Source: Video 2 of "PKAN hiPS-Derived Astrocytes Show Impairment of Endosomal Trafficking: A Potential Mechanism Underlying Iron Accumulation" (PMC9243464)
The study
PKAN is a neurodegenerative disease with brain iron accumulation, caused by PANK2 mutations that affect coenzyme A synthesis. The authors compare vesicle uptake and movement in control and patient astrocytes, 50-60 days old, with and without drug treatment.

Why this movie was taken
It is an example from the live vesicle-tracking experiments. Astrocytes expressing SynaptoZip, an engineered VAMP2 carrying a bait inside the vesicle, were given the fluorescent peptide Synbond (Alexa-647, 5 nM) for 5 min and washed, so that vesicles that had undergone exo-endocytosis are labelled. Single greyscale panel, cropped to a small region; bright signal is Synbond. The blue circle marks the tracked endosome and the blue line its track. Whether the cell is control or patient is not stated. 60x oil objective, deconvolved. The printed clock runs 0.00-1.76 s over 45 frames (about 0.04 s each; the methods state 20 frames per second). Scale bar 1 µm.

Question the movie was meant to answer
How does a single Synbond-labelled endosome move inside the cell over about two seconds?

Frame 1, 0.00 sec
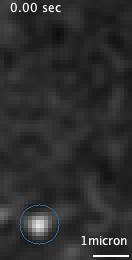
This is a patch of cytoplasm, roughly 4 by 7 µm, in a human iPSC-derived astrocyte that carries SynaptoZip on its VAMP2 vesicles. VAMP2 is a vesicle SNARE: when a vesicle fuses with the plasma membrane, the lumenal bait faces the medium and can bind Synbond, and endocytosis then brings the bound peptide inside. After the 5 min pulse and wash, a bright spot should therefore be a compartment whose membrane recently visited the cell surface. In other cells, such endosomes alternate between confined jiggling, tethered or hemmed in by cytoskeleton and organelles, and directed runs powered by kinesin or dynein on microtubules, typically at about 1 µm/s or somewhat faster. The experiment asks which behaviour this endosome shows; across many tracks, it asks whether losing PANK2, and with it normal coenzyme A supply, alters uptake or transport.

At time zero the endosome is a single compact, strongly labelled body about half a micron across, close to the optical blur limit, so its true size may be smaller. It stands well above the faint cytoplasmic background, and a dimmer neighbour, perhaps another labelled vesicle, lies about 1 µm away. The endosome has no track yet, so one frame cannot say whether it is docked, diffusing or already motor-driven.

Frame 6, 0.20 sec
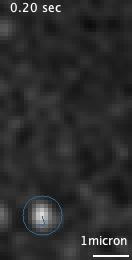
The endosome goes from small, local movement to what may be the start of a directed run. For roughly the first 0.16 s it shifts only about 0.1 µm, mostly sideways. This is compatible with a vesicle held by a tether or boxed in by the surrounding cytoplasm, though part of it could be tracking error. It then turns and, in the last 0.04 s, jumps nearly 0.2 µm away from its starting area, looking slightly stretched along that direction, perhaps from moving during the exposure. The dimmer neighbour does not follow, so the whole cell or stage drifting is an unlikely cause.

That last step corresponds to about 4 µm/s, faster than the typical motor speed given earlier. Several motors pulling together, recoil after a tether lets go, or a moving microtubule could each produce it. One step cannot separate these from a random jump; several more in the same direction would favour motor transport. Synbond stays concentrated in one compact spot, with no visible sign of fission or fusion.

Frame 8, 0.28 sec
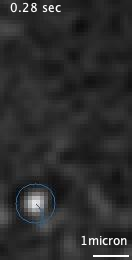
The endosome keeps going the way it set off, which strengthens the case for directed transport. It makes two more forward steps, about 0.15 and then 0.25 µm, so with the earlier jump it has advanced three times in a row without reversing. A freely diffusing or tethered vesicle would more often step back. The neighbouring spot again stays behind, so this endosome is moving through the cytoplasm.

Its path bends by some 30° at the last step, perhaps because it follows a curved microtubule or changes tracks, though localization error could add to the angle. The pace averages nearly 5 µm/s, or about 4 if the stated 20 frames per second is right. In other cells, endosomes and peroxisomes can reach such speeds in short bursts, so motors remain plausible, but a sliding microtubule or elastic recoil could contribute. Recoil should soon die away; sustained travel would argue against it. Microtubule polarity is unknown, so kinesin and dynein cannot be told apart.

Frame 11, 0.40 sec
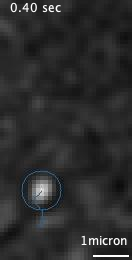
The endosome keeps running but slows and curves, and the sustained travel makes simple elastic recoil less likely. It takes three more steps of about 0.13-0.16 µm, roughly 3.5 µm/s by the clock (near 3 at 20 frames per second), down from almost 5. It has now gone six steps without turning back and lies about 1 µm from where it started. Motor transport along a microtubule is the best explanation, although a moving microtubule carrying the endosome would look much the same.

The heading, which had leaned to one side, swings to the other by several tens of degrees. The endosome may be following a curved or bending microtubule, switching to a crossing one, or being steered around an obstacle; each step is only slightly larger than an image pixel, so the exact angle is uncertain. There is no pause at the bend. Synbond remains in one compact body, with no sign that the endosome splits or fuses as it travels.

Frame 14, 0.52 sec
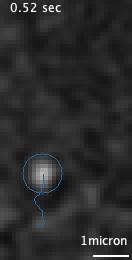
The endosome keeps running and its path straightens, as expected if it has rejoined a straight stretch of microtubule. It advances about 0.47 µm, in steps of roughly 0.10, 0.15 and 0.21 µm. By the clock that averages near 4 µm/s, or just over 3 at 20 frames per second. It has now gone nine steps without reversing and lies about 1.4 µm from its start. The faster last step weakens elastic recoil further, because recoil should fade as tension is released. The uneven pace could reflect changing drag or changes in motor activity.

The earlier bend now looks like a sideways detour of about 0.25 µm, after which the endosome returned to nearly its original line. A kinked microtubule, a brief sidestep around an obstacle, or a microtubule bending sideways would all fit.

Now that the endosome has moved clear, a faint Synbond spot, perhaps a third as bright, shows at its starting point. It could be a separate vesicle that the endosome had hidden, or a little membrane left behind. The endosome's own label shows no clear drop, so fission is not indicated, but these frames cannot exclude it.

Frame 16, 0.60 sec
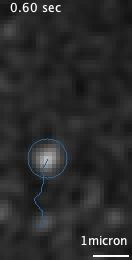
The endosome speeds up again while holding its course, as expected if its driving force is still active rather than a spent elastic recoil. It covers about 0.44 µm in two steps of roughly 0.20 and 0.24 µm, about 5.5 µm/s by the clock (near 4.4 at 20 frames per second). That makes eleven forward steps in a row, ending some 1.8 µm from its start, while the dimmer neighbour stays almost in place.

This is fast for a motor, but not without precedent: Rab5 endosomes in HeLa and RPE cells ran in bursts of up to about 8 µm/s. Of 185 runs above 5 µm/s, 112 followed essentially static microtubules and only 2 a fast-moving one, and the authors credited dynein on the endosome [PMC3167862]. Motors alone could therefore account for this pace, and extra speed from a sliding or straightening microtubule is possible but less likely. Microtubules are unlabelled here, so this remains a guess.

The heading tilts by about 20°, carrying the endosome to the side opposite its earlier detour, perhaps along a gently curved track. Synbond remains in one compact body.

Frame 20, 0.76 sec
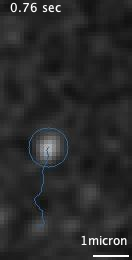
The endosome brakes sharply but does not reverse, so its fast run gives way to a slower creep along the same general course. Its first step shrinks to about 0.04 µm, close to a stall and within localization error, and is followed by forward steps of roughly 0.1 µm each. The total is only 0.3 µm, near 1.8 µm/s by the clock (about 1.5 at 20 frames per second), a third of the preceding pace. It now lies about 2.1 µm from its start.

This speed needs nothing beyond ordinary kinesin or dynein. An obstacle, a brief tether, opposing motors or a slower state of the same motors could brake it; in other cells, single endosomes switch abruptly between fast and slow segments within one run [PMC3167862]. Spent recoil would slow it too, but the continued advance after the near-stall fits that less well.

Synbond remains in one compact body, with no visible fusion or fission, but in the last 0.08 s its peak dims by about a fifth. The endosome may be moving in depth. The near-stall comes before the dimming, so the braking is not just motion hidden along the viewing axis.

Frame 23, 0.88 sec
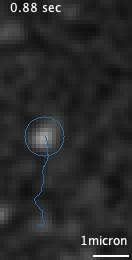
The endosome does not stall: it creeps forward and then lunges, so whatever drives it was probably hindered rather than lost. It advances by roughly 0.06, 0.09 and 0.18 µm, totalling about 0.33 µm, or near 2.7 µm/s by the clock (about 2.2 at 20 frames per second). It now lies about 2.5 µm from its start. The first two steps continue the slow phase, which has thus lasted from 0.60 to 0.84 s; the last returns to over 4 µm/s.

Such a rebound weakens the idea of a single spent recoil. The endosome may have pulled past an obstacle or broken a brief tether, but one long step cannot decide. Its heading swings some 25-30° toward the side of its early detour, perhaps along a bent or crossing microtubule.

Synbond stays in one body but has dimmed to about 70% of its peak at 0.68 s and looks slightly broader, while the dim neighbour stays clearly visible in place. A change of focus across the whole field is therefore unlikely; the endosome itself has probably shifted in depth. In other cells, endolysosomes make small shifts in depth as they get past crossing microtubules and other vesicles [PMC5482975]; something similar but larger would fit here.

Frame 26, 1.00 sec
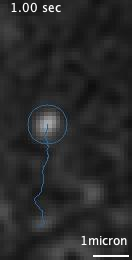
The endosome keeps moving forward but does not sustain its lunge, so the fast phase has not been restored. Its three steps of roughly 0.13, 0.14 and 0.11 µm total about 0.35 µm, near 3 µm/s by the clock (about 2.4 at 20 frames per second). This is faster than the creep after 0.60 s but well below the earlier peak.

Synbond in the endosome reaches its dimmest at 0.92 s, about 60% of its peak brightness at 0.68 s, and has partly recovered by 1.00 s. Bleaching or loss of cargo would not reverse, so the endosome has probably dipped out of focus and is returning. Some of its travel is then along the viewing axis, and the speeds here are slight underestimates. Passing over or under an obstacle would explain both the slow stretch and the dip, but no obstacle is labelled.

The endosome's heading swings back and straightens, leaving a sideways kink of only about 0.1 µm; the crossing microtubule I suggested last time now seems unnecessary. It has advanced about 2.8 µm from its start with no clear reversal since 0.16 s, which still favours motor transport along one general course. Another faint Synbond spot, perhaps a vesicle, stays nearly in place for several frames, again arguing against drift.

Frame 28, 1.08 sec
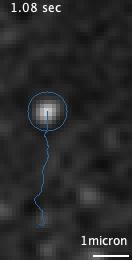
The endosome picks up speed again and runs almost perfectly straight, as expected of cargo still driven along one stretch of microtubule. It advances about 0.20 and then 0.14 µm, averaging near 4.3 µm/s by the clock (about 3.4 at 20 frames per second), with almost no sideways shift. It now lies about 3.2 µm from its start. The fast phase I called unrestored last time has at least partly returned, so the earlier lunge may not have been an isolated release.

Averaged from 0.16 s, the endosome has moved at about 3.3 µm/s (2.6 at 20 frames per second). A rare lunge cannot explain that. Fast motors are the simpler reading, given the fast endosome runs seen on static microtubules in other cells; a moving microtubule could still contribute, and these images cannot separate the two.

The Synbond spot brightens by about a quarter and becomes more compact, completing most of its recovery. The endosome is probably back near focus, so this is not evidence of fusion.

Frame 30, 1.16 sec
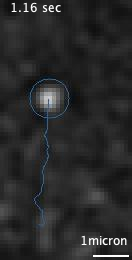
The endosome has settled into a steady fast run, so the recovery seen in the last note was real and its drive is still active. It takes two similar steps of about 0.19 and 0.17 µm, near 4.5 µm/s by the clock (about 3.6 at 20 frames per second), and now lies roughly 3.5 µm from its start. It has held this average pace for four steps over some 0.7 µm, longer than expected from a single tether release.

The path stays nearly straight, drifting sideways by only about 0.06 µm. The slower stretch before it was more crooked, perhaps because obstacles or brief tethers held the endosome back there and a clearer stretch of microtubule lies here; however, localization error also makes short steps look crooked. A faint neighbouring Synbond spot shifts about 0.2 µm, but across the endosome's course, so shared drift does not explain the run. Fast motors and a moving microtubule remain indistinguishable, and the cargo remains in one body.

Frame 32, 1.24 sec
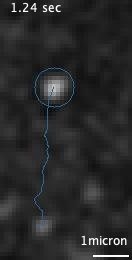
The endosome keeps its fast run and veers slightly, so its drive persists through a gentle turn. It takes two steps of about 0.15 and 0.19 µm, near 4.2 µm/s by the clock (about 3.3 at 20 frames per second), reaching some 3.8 µm from its start. This pace has now lasted six steps over roughly 1 µm, which further weakens a brief release from a tether.

Both steps lean about 20-25° toward the side opposite the early detour, after an almost straight stretch. Two steps leaning the same way suggest a real bend more than localization error would, probably a curving microtubule, though a crossing one is possible. There is no slowing at the turn.

The faint Synbond spot at the endosome's starting point, nearly lost for the last few frames, becomes distinct again. Its return to the same place suggests a vesicle confined there and drifting in and out of focus. Having been visible since the endosome moved clear, it says nothing new about fission.

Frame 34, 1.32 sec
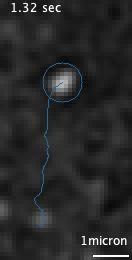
The endosome turns sharply while still advancing, so the bend noted last time is real and its drive survives the turn. Its steps of about 0.15 and 0.11 µm now point roughly 55-60° from its long straight course, up from 20-25°, and carry it more sideways than forward. It averages near 3.3 µm/s by the clock (about 2.7 at 20 frames per second), lies some 4 µm from its start, and may be slowing. Both steps are well above localization error, but two steps are too few to tell slowing from its usual uneven pace.

The turn of about 60° takes only some 0.6 µm of path, a tight curve for a single microtubule unless it is buckled. I called a curving microtubule probable last time; switching to a crossing one now looks at least as likely. A microtubule swept sideways, or steering around an obstacle, also remains possible. If the endosome holds this new line, switching would gain support; a return would suggest a detour. Synbond remains in one body, slightly stretched along the new heading, probably by motion blur.

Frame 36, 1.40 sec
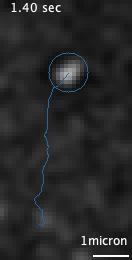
The endosome keeps running but only partly holds its new heading, so its course now looks like a moderate bend, not a sharp turn. It takes steps of about 0.12 and 0.19 µm, averaging near 3.9 µm/s by the clock (about 3.1 at 20 frames per second), and lies some 4.3 µm from its start. The possible slowing before this did not last, so the drive survived the turn.

Both steps point roughly 30° from the long straight course. That is close to the 20-25° lean where the bend began, so the 55-60° heading in the last note was probably exaggerated by a brief sideways excursion or localization error. A gently curving microtubule is plausible again. Switching to a crossing one remains possible, but the track no longer requires it.

The faint Synbond spot near the starting point has dimmed by about half since 1.24 s, perhaps by leaving focus again, while the endosome travels on as one compact body.

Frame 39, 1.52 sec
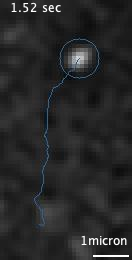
The endosome keeps its fast run and settles onto a new line, so the bend has redirected its transport and was not a brief sidestep. It takes steps of about 0.19, 0.19 and 0.15 µm, a net advance of some 0.49 µm, or near 4 µm/s by the clock (about 3.3 at 20 frames per second), and now lies roughly 4.7 µm from its start.

The endosome's single-step headings swing widely, probably from localization error or jiggle around the track, but over the last 1.1 µm or so its path runs about 40° from the long straight course. The 30° bend I gave last time was therefore slightly too small. Holding the new line argues against a detour around an obstacle, and modestly favours a switch to a crossing microtubule, which I had set aside as unnecessary; a single microtubule that bends and then straightens fits too. Speed does not drop, so any handover was quick. Synbond remains in one compact body.

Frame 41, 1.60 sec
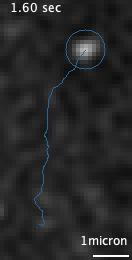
The endosome keeps up its fast run along the new line. It takes two even steps of about 0.15 and 0.16 µm, near 3.8 µm/s by the clock (about 3.1 at 20 frames per second), and now lies roughly 5 µm from its start. These steps point some 30° from the long straight course. The path since the bend still averages near 40° over about 1.4 µm, so the small difference is probably localization error or a gentle curve.

This run has lasted about 36 steps without clear reversal. A single purified kinesin-1 averages only about 1 µm per run [PMC4453223], so one such motor would rarely carry cargo this far. But dynein-dynactin in living cells averages about 2.7 µm [PMC13016606], and kinesin-3 runs more than ten times as far as kinesin-1 [PMC6861319], so distance alone does not show that several motors share the cargo. Sharing would help any handover between microtubules. A moving microtubule is hard to credit as the sole driver over 5 µm and around a bend. Synbond stays in one compact body, so nothing suggests arrival at a fusion partner.

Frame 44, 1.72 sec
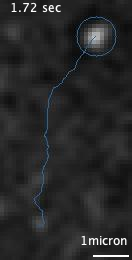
The endosome stays on its new line but may be starting to slow. It advances about 0.48 µm, or near 4 µm/s by the clock (about 3.2 at 20 frames per second), and now lies roughly 5.5 µm from its start. Its successive steps shrink from about 0.22 to 0.16 to 0.09 µm. Obstacles, a slower state of the motors or less help from a moving microtubule could do this. The last step is too short for localization error alone to explain, but the endosome has made similarly short steps before and recovered, so this is not yet braking.

The endosome again heads about 40° from the long straight course, so the 30° lean in the last note need not mean a curve. It has followed this line for nearly 1.9 µm, as expected along a straight stretch of microtubule, either a crossing one or the same one beyond its bend.

Near the starting point, a weak Synbond spot shows again, possibly a confined vesicle drifting in and out of focus, though background flicker could look similar. The endosome itself remains in one compact body.

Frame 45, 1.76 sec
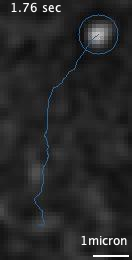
The endosome probably is slowing as the movie ends. It advances only about 0.09 µm, or near 2.1 µm/s by the clock (about 1.7 at 20 frames per second), as short as the step before it and about half its usual stride. Ordinary motor speed can account for this, and the 0.60 s slowdown ended in recovery, so two short steps need not mean arrival. Synbond is as bright and compact as in the previous frame, so nothing suggests that the endosome is leaving focus and only appears to slow.

Over the whole movie, this endosome jiggled for about 0.16 s, then ran some 5.5 µm net without clear reversal, averaging about 3.4 µm/s (2.7 at 20 frames per second), through a slow stretch and a lasting bend. Motor transport along microtubules fits best, by one motor team or several in turn; help from a moving microtubule is possible but not needed. The cargo itself shows no clear fission or fusion. Motor type and destination stay unknown, and one track of unstated genotype says nothing about PANK2 loss.

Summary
The astrocyte's VAMP2 vesicles expose SynaptoZip's lumenal bait when they fuse with the plasma membrane. Endocytosis then returns the bait to the cytoplasm carrying Synbond, so the bright spot marks membrane that recently visited the surface. The movie begins after uptake and shows only the transport that follows.

From 0.00 to 0.16 s the endosome shifts about 0.1 µm, as if tethered or confined. It then runs without clear reversal, reaching about 5.5 µm/s near 0.60 s. It creeps at about 1.8 µm/s until 0.84 s, recovers unevenly, and is fast again by 1.08 s. During and just after the creep its Synbond signal dims, to about 60% of its 0.68 s peak at 0.92 s, then recovers, so the endosome probably dips in depth and returns. Between about 1.2 and 1.4 s it bends onto a line roughly 40° from its earlier course with little loss of pace. Its last two steps are short while it stays bright. Synbond remains in one compact body, with no clear fission or fusion; a faint spot seen at the starting point once the endosome leaves is probably a separate vesicle, though left-behind membrane cannot be excluded. Microtubule motors are the likely drive, but neither motors nor microtubules are labelled.

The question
The endosome moves by a short confined phase followed by one long, directed run with changing speed and a lasting bend. It ends about 5.5 µm from its start and averages about 3.4 µm/s during the run by the clock, or 2.7 if the stated 20 frames per second is right. Its mean squared displacement during the run grows almost with the square of time (exponent about 1.9), close to pure directed motion. By contrast, the endosome in the companion movie, shown by the authors as diffusive, ends only about 2.4 µm from its start after 9.6 s. The movie answers how this endosome moves clearly, apart from that timing uncertainty and motion in depth. The track at 0.52, 1.08, 1.40 and 1.76 s shows the persistence and bend; 0.16-0.20 s shows the onset and 0.60-0.84 s the slowdown. What drives it is answered only partly, and one track of unstated genotype cannot show any effect of PANK2 loss.

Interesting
First, the average exceeds typical motor speeds of about 1 µm/s. Early endosomes in other cells reach 5-8 µm/s in bursts, mostly on static microtubules and probably by dynein [PMC3167862], so fast motors are more likely than a moving microtubule. I am confident the run is fast, but not of its cause. Imaging Synbond with labelled microtubules, verifying the frame interval, and acutely inhibiting dynein or kinesin would test it.

Second, the endosome slows almost to a stall just after 0.60 s, creeps until 0.84 s and dims, then recovers in speed and brightness without reversing. Getting past an obstacle by shifting in depth, as endolysosomes do on a smaller scale in other cells [PMC5482975], would explain both; a brief tether, opposing motors or a slower motor state could also slow it. I am fairly sure of the slowdown and the dimming, much less of their origin. Imaging microtubules, ER and other organelles alongside 3D tracking would show whether pauses recur at contacts or crossings.

Third, the endosome changes course at 1.2-1.4 s, with at most a slight, brief dip in speed. It may switch microtubules or follow a bent one; I am confident of the bend and undecided between these. Labelled microtubules in 3D would distinguish them, and repeated tracks would show whether other endosomes turn there.

